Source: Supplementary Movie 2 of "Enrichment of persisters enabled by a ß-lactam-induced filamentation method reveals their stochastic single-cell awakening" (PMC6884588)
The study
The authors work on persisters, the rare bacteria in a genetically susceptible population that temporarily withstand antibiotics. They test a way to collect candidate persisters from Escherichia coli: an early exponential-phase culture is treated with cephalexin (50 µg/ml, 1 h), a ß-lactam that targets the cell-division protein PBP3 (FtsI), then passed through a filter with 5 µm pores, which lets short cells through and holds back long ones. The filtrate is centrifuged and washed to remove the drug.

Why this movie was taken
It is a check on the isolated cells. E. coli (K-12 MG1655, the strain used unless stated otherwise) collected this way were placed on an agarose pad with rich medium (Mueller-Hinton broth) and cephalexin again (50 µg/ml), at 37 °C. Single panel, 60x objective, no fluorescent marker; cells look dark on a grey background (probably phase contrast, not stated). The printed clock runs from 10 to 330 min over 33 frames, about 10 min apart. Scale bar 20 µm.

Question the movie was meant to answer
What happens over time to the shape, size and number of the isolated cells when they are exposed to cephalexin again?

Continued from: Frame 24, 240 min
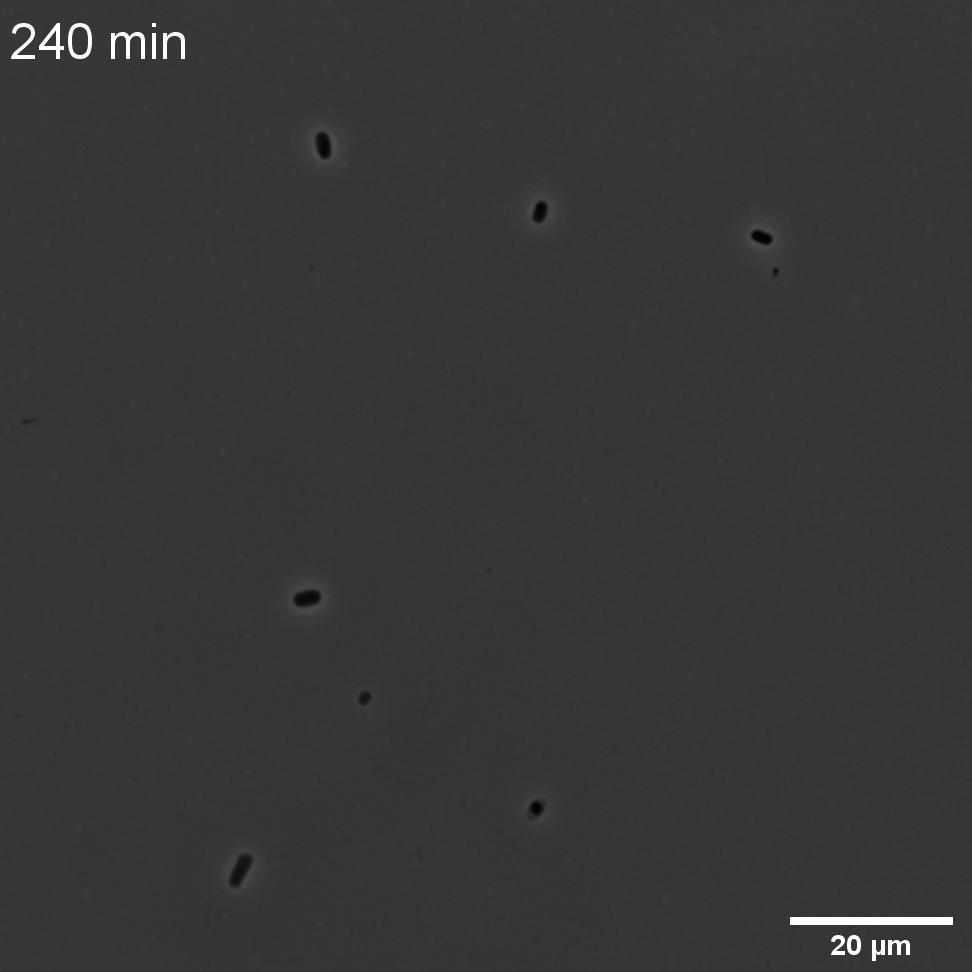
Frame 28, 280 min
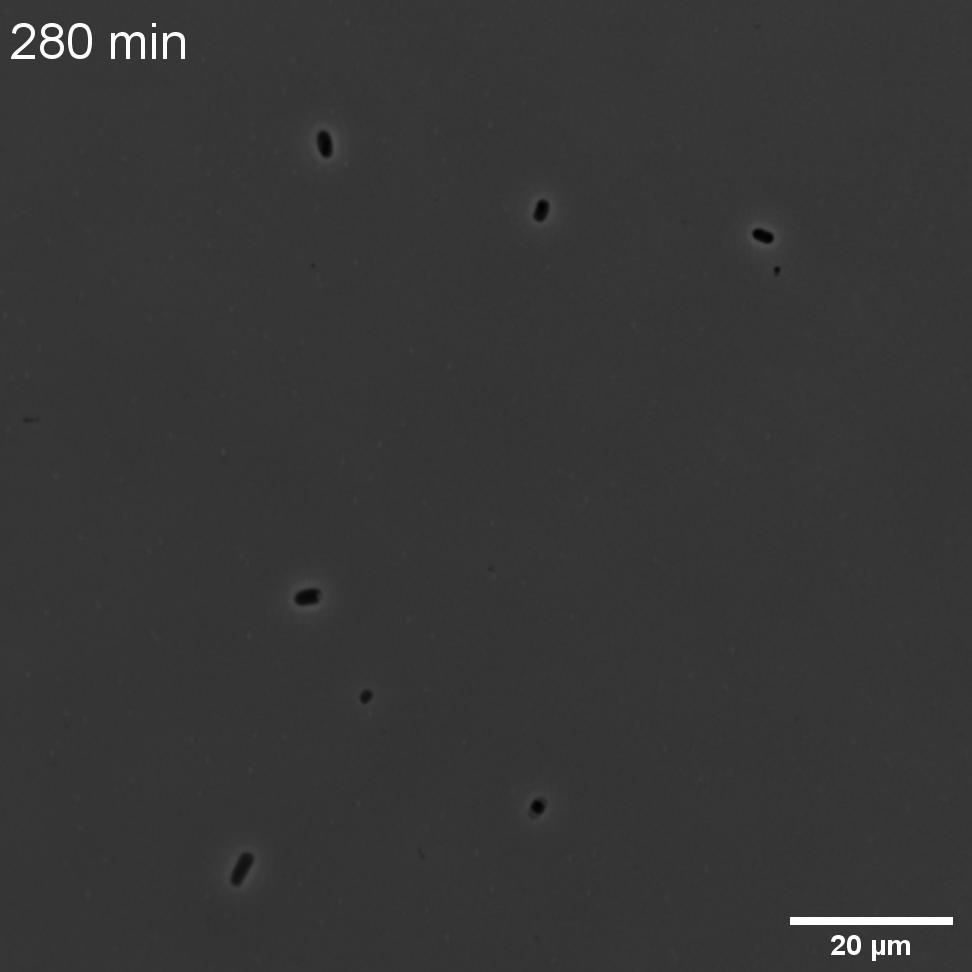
One arrested rod now changes inside without growing: its cytoplasm appears to have pulled back from one pole. Between 270 and 280 min, a paler notch opens at one end of the rod nearest the pale small body. The cell keeps its overall length and the rest stays dense, so the wall is probably still in place with the inner membrane drawn away from it, as in plasmolysis. That would follow if the cell lost turgor through membrane damage or failing ion balance. A drying pad could also draw water out, but the other four rods show no such notch. A local inclusion or an optical effect remains possible, since only this last time point shows it.

The change is not the bulging near a blocked division site typical of cephalexin lysis, nor is it waking, because the rod has not lengthened. It resembles the body with off-centre content, which may have reached its state the same way. The other four rods and both small bodies are unchanged, and cell number stays constant.

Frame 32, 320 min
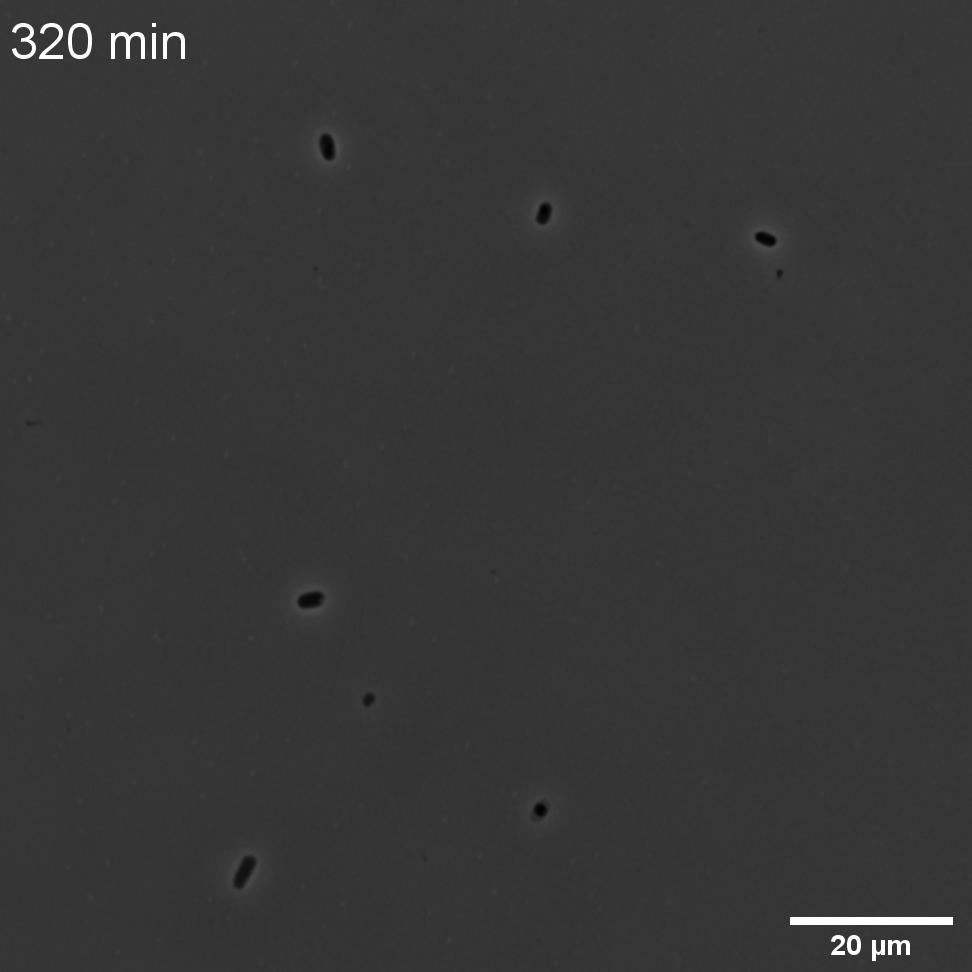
The notched rod partly reverses its internal change without starting to grow. The gap at its pole first deepens, so that by 290 min this corner of the cell is nearly as pale as the medium, with one dark flank still reaching the old pole. It then fills in steadily through 300 and 310 min, and by 320 min more than half of the lost contrast has returned. The other rods stay sharp and steady over these frames, so a focus change does not explain it. If this was plasmolysis, the cytoplasm has probably re-expanded against the wall as water returned, which needs a membrane that still holds solutes. That weakens the 280 min suggestion of lasting membrane damage and its likeness to the body with off-centre content, whose paler end persists. It does not prove life: passive water movement, cytoplasm leaking into the gap, or a tilting inclusion could also narrow the notch.

The other four rods and both small bodies are unchanged. After 310 min in rich medium with cephalexin, no cell has visibly filamented, divided or lysed, so cell number is constant and the arrest continues. Viability still needs regrowth after drug removal.

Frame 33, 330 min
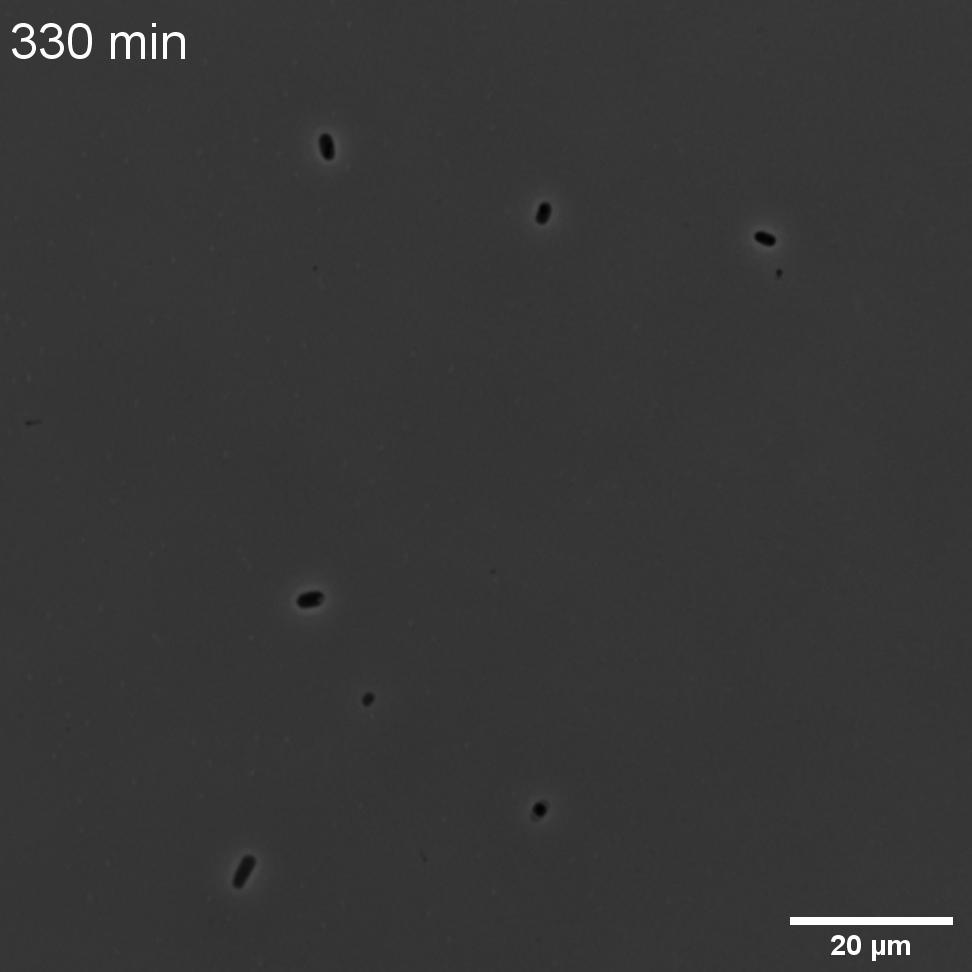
The isolated cells end the movie still arrested: between 320 and 330 min all five rods keep their length and width, and both small bodies persist. The paler patch at the pole of the notched rod remains and is no weaker than before, so its refilling has stalled for now and that cell has not fully recovered.

Over 320 min, long enough for a dozen or more doublings by freely growing *E. coli* in this medium, no cell filaments, divides or visibly lyses, and every rod's overall length is still within about 0.1 µm of where it began. With the more cautious 0.3 µm limit, any steady growth of a 4 µm rod is slower than about one doubling in two days. Shape, size and number therefore stay essentially constant under renewed cephalexin, as expected if PBP3 has no active septum to build. That fits persister-like dormancy, but intact dead cells would look the same, and only regrowth without drug could tell them apart.

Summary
*Escherichia coli* grows by inserting side-wall peptidoglycan and divides with a septum crosslinked by PBP3. Cephalexin blocks PBP3, so growing cells filament and then often lyse. Filtration after drug treatment therefore enriches cells that failed to elongate, whether dormant, very slow or dead.

From 10 to 330 min in rich medium with cephalexin at 37 °C, five short rods (roughly 2.4–4.1 µm) neither elongated, constricted, bulged nor lysed, and their overall lengths held to about 0.1 µm. Two smaller bodies also persisted, one pale and one with dense content drawn away from a paler end. In the companion recording of susceptible cells on the same kind of pad, filaments doubled in length about every 40 min and the first had lysed by 120 min. Here any steady growth of a 4 µm rod was slower than about one doubling in two days. The only visible internal change came late: between 270 and 280 min, one rod developed a paler polar notch, which deepened to 290 min, partly refilled by 320 min and remained at 330 min without the cell growing. Without growth or active septation, PBP3 inhibition probably had little to disrupt.

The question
Under renewed cephalexin, the isolated cells essentially keep their shape, size and number. The frames at 10, 50, 160, 240 and 330 min show the same five rods and two smaller bodies, with no filament, division or visible lysis. One rod's polar notch, present from 280 min, is a change in content at one pole and not growth or division.

The movie answers the question clearly for these cells. It answers only partly whether they are persisters: lack of growth argues against ordinary resistance, but dormancy and death without lysis look alike. The sample is small and the field has no growing cell of its own, though the companion recording shows that such pads support growth and that the drug acts on them. A second companion recording, of cells isolated the same way on a pad without drug, shows that some can regrow: about 18 of 58 dark cells had clearly enlarged by 70 min, while none of about 70 paler bodies had. Many dark cells there stayed unchanged too, so a dark, intact outline does not by itself show life.

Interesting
First, one rod's cytoplasm may have retracted from a pole after more than four hours of apparent stability, then partly re-expanded. This could reflect lost turgor, local plasmolysis or an inclusion. I am confident that the notch and its partial refilling are real, but unsure of their cause. Membrane and cytoplasmic dyes, with a voltage reporter and propidium iodide, could separate these.

Second, the small body with off-centre content kept its paler end throughout. That suggests lasting damage, probably death, with an outer envelope still holding its shape; confidence is moderate. The same dyes, followed by drug washout, would test it.

Third, no rod woke in 320 min of rich medium, although cephalexin should still permit elongation and roughly a third of dark cells in the drug-free companion recording regrew within about an hour and a half. Five non-waking cells still allow a true waking fraction of up to about 45% (95% limit), so this may be chance, or these rods may be dead or deeply arrested, or the drug itself may hinder waking. Imaging hundreds of isolated cells with ATP or translation reporters on cephalexin and drug-free pads side by side, then washing the drug out, would test it.

